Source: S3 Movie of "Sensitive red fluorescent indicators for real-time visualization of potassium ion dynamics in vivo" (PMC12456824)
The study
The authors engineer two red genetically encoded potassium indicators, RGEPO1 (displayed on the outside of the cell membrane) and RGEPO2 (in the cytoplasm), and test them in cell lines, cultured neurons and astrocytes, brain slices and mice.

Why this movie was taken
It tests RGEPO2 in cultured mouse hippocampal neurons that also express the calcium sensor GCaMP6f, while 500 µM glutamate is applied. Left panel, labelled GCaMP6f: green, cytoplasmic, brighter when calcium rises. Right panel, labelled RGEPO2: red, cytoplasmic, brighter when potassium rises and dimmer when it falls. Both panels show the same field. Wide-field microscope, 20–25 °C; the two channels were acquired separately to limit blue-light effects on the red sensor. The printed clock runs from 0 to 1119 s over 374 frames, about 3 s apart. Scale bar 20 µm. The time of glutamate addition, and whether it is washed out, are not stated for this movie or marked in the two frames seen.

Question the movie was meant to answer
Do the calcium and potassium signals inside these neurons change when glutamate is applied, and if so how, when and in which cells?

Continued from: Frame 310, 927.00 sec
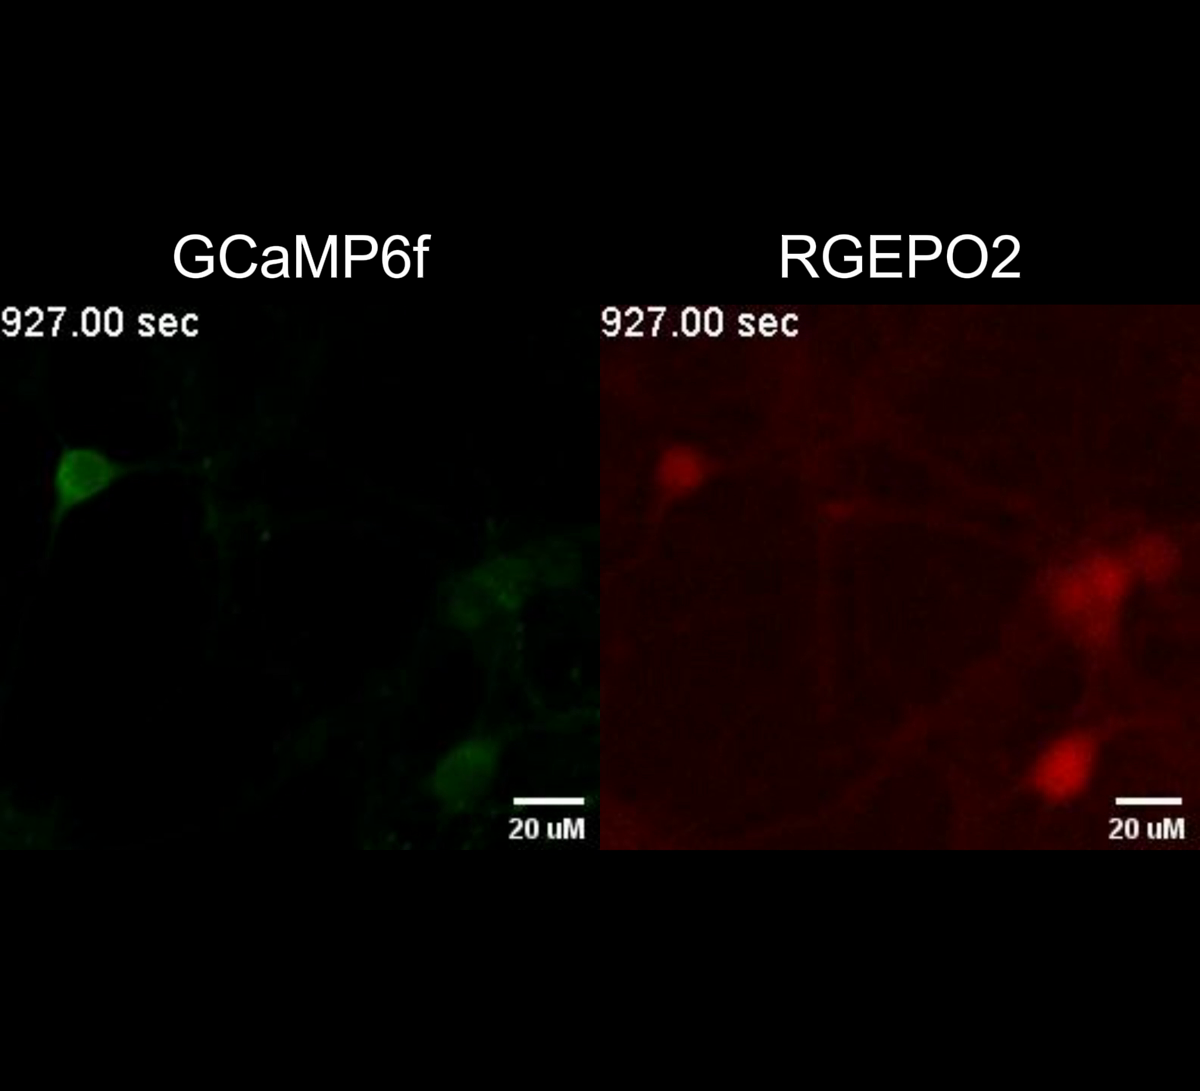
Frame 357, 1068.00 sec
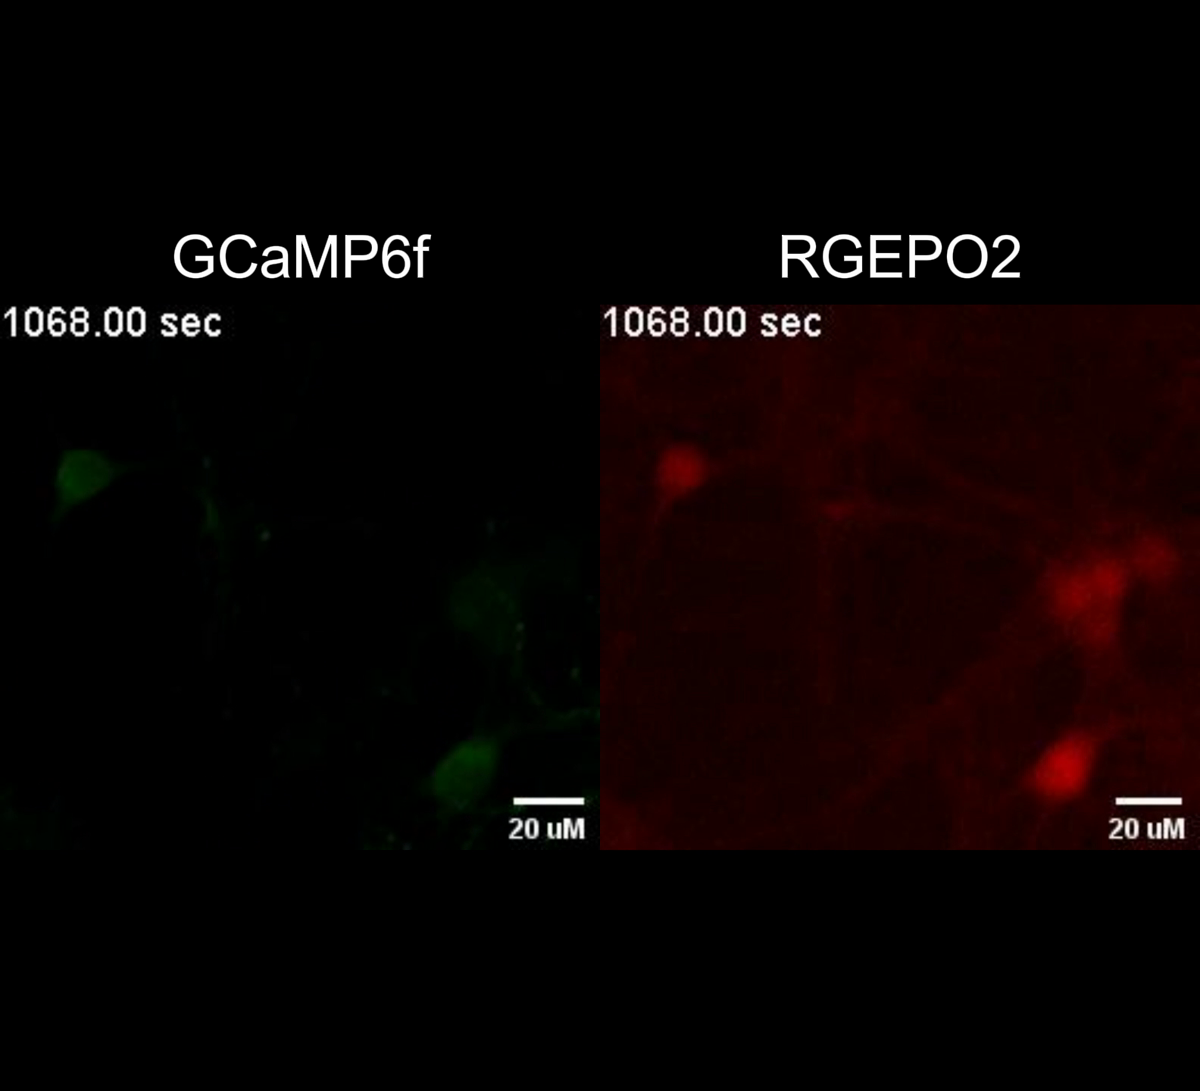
The neurons keep up frequent shared calcium transients, and 1068 s simply falls between two of them. GCaMP6f peaks strongly near 954 and 993 s in the isolated neuron, the cluster and the neuron below, with its dendrite, and smaller peaks recur about every 6-18 s. One clustered soma again responds most, about sixfold at both large peaks. This repeated, shared timing across separate cells strengthens the case for synaptic network activity, though spikes are not resolved. Between peaks extrusion clears calcium within a few seconds: at 1068 s the cluster is near its resting signal, and the isolated soma is down to about twice its own, its best clearance so far. Neurite specks stay visible as the somata dim, which argues against weaker illumination.

RGEPO2 still creeps up in the lower neuron, to about 83% of its start, in two clustered somata and in the isolated soma, to 47%. It keeps falling in the most active clustered soma, from 63% to 55%. Firing may be costing that cell potassium faster than the Na⁺/K⁺-ATPase returns it, although acidification or a focus change cannot be excluded. The rest seem to be nearing pump-leak balance short of full recovery.

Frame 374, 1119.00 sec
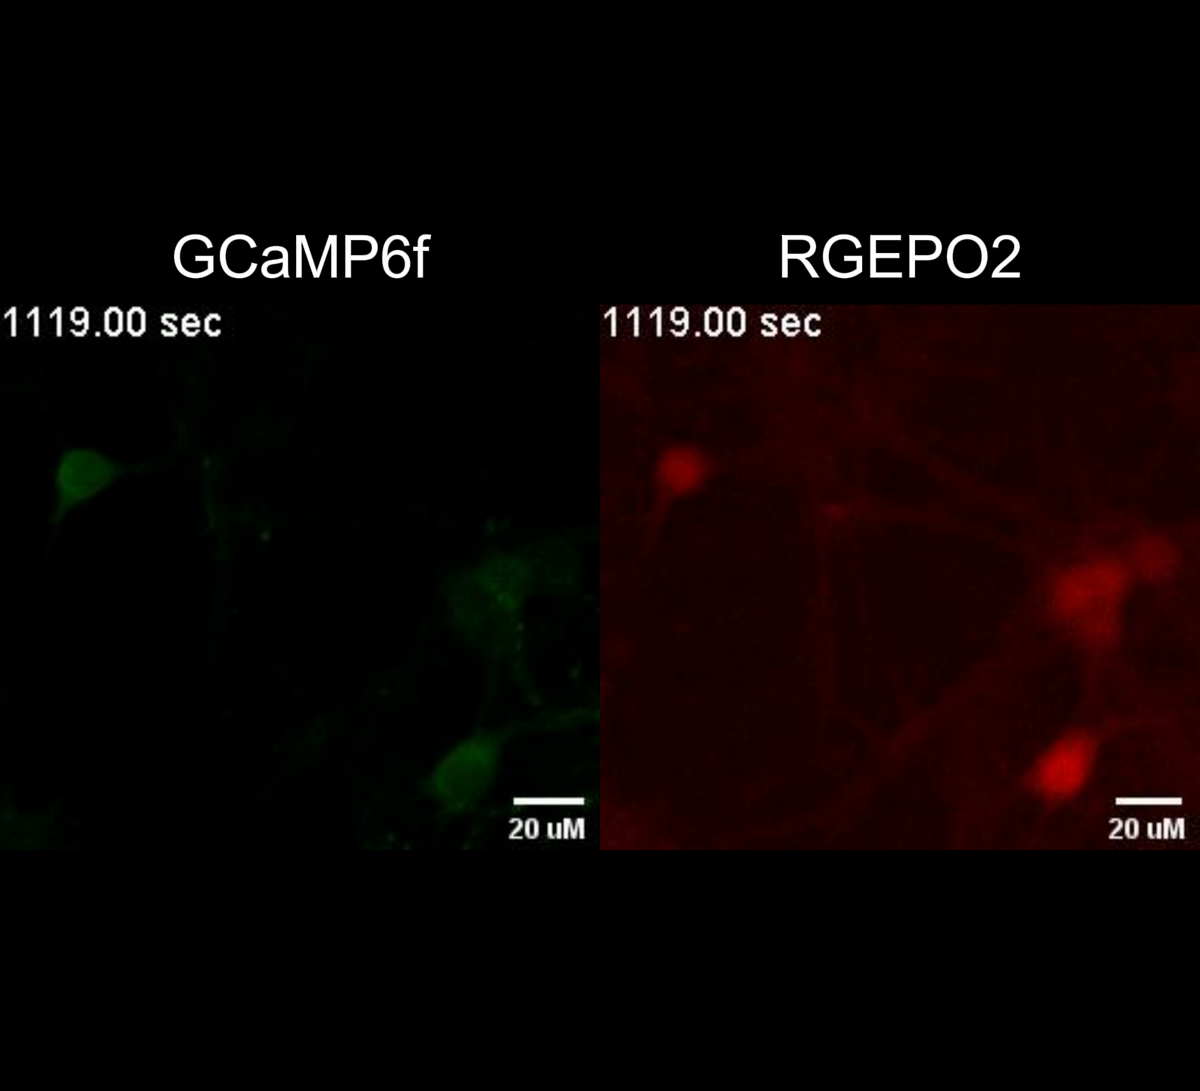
The neurons end the movie with calcium transients recurring about every 6-18 s. GCaMP6f rises together in the isolated neuron and the cluster near 1074, 1092, 1104, 1110 and 1116 s, with the lower neuron and its dendrite joining most clearly near 1092 s. The most active clustered soma jumps about sixfold at 1074 s. Each return within a few seconds shows that extrusion works again, and the shared timing fits recurrent synaptic firing, though spikes and the true event rate are unresolved. The isolated soma's troughs still lie at about twice its resting signal.

RGEPO2 shows no dip at single peaks, so each burst moves too little potassium to detect against the large internal pool.

Glutamate thus loaded these cells with calcium within seconds and lowered potassium over about 95 s. Potassium then returned over many minutes, cell by cell. RGEPO2 ends at about 80% of its start in the lower neuron, the paler soma and one clustered soma, but at only about half in the isolated neuron and the other two clustered somata, one of which has slipped back as it fired strongly. Refilling is therefore incomplete, although slow bleaching could hide part of it.

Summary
Neurons keep potassium high and calcium low inside with pumps and exchangers; glutamate receptors and depolarization open leaks that run both gradients down. Here the cells were steady until glutamate was marked at 21 s. Calcium rose through somata and neurites by 24 s and saturated GCaMP6f in the main somata by about 30 s. RGEPO2 began to fall at 27 s, clearly by 39 s and fastest in the cluster, and bottomed out near 115-120 s at about 12-20% of its start in the main somata, despite the ACSF mark at 51 s. Calcium eased in the cluster from 36 s, but the lower neuron stayed near saturation for minutes and cleared in two steps, at about 210-234 s and 528-576 s. At 168-174 s a second calcium wave, probably real, crossed the cluster, the paler soma and the lower neuron, and RGEPO2 dipped after it. Potassium then returned, first in the paler soma from about 200 s and last in the isolated neuron, probably as the Na⁺/K⁺-ATPase outpaced the remaining leak. Shared calcium swings appeared near the cluster from about 250 s, included the isolated neuron from about 600 s and became frequent after 786 s, suggesting returning network firing. At the end RGEPO2 stood at about 80% of its start in three somata but only about half in the other three.

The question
The movie answers this clearly for direction and timing, but only partly for potassium amounts. Calcium rises within one frame of the glutamate mark in all the main somata and their neurites. RGEPO2 then falls in every soma, last in the lower neuron. Both reverse at cell-specific rates: RGEPO2 recovers over minutes to different extents, and calcium falls to a low but repeatedly spiking level. The pattern agrees with other work, where the same glutamate pulse lowered a potassium sensor for about 120 s with recovery over about 900 s [PMC6331434]. Saturation hides calcium peaks, only six somata are seen, and there is no calibration, pH control or untreated dish. In the companion movie with 30 mM KCl, RGEPO2 also fell, to roughly half, after calcium rose, although that treatment caused no potassium fall in neurons in that other work. Some of the dimming may therefore reflect pH or another effect of calcium load.

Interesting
1. Potassium return lags the ACSF mark by about two and a half to three minutes, and its extent differs between neighbours: the paler soma regains about three quarters of its signal by 363 s, when the isolated neuron has only a fifth. Sodium overload, low ATP, persistent receptor current or acidification could delay it. The lag and the differences are clear, their cause uncertain. Test with a pH sensor, a potassium-insensitive RGEPO2 mutant, sodium imaging, and ouabain or NMDA receptor block during washout.

2. A second calcium wave at 168-174 s, long after washout began, lights neighbouring somata and dotted neurites, fades over 20-30 s and is followed by a potassium dip, clearest in the paler soma. Self-released glutamate or a synchronous burst could cause it; focus change is less likely because the two sensors move in opposite directions. Test with NMDA and AMPA receptor blockers or tetrodotoxin added at washout.

3. Shared calcium transients return while potassium is still refilling, with no RGEPO2 dip at single peaks; yet the clustered soma with the largest transients loses RGEPO2 from about 68% to 55% after 786 s. Synchrony is well supported; synaptic origin is likely, since no such events appeared in the short baseline; the link to potassium loss rests on one cell. Test with tetrodotoxin, faster imaging and patch recording.

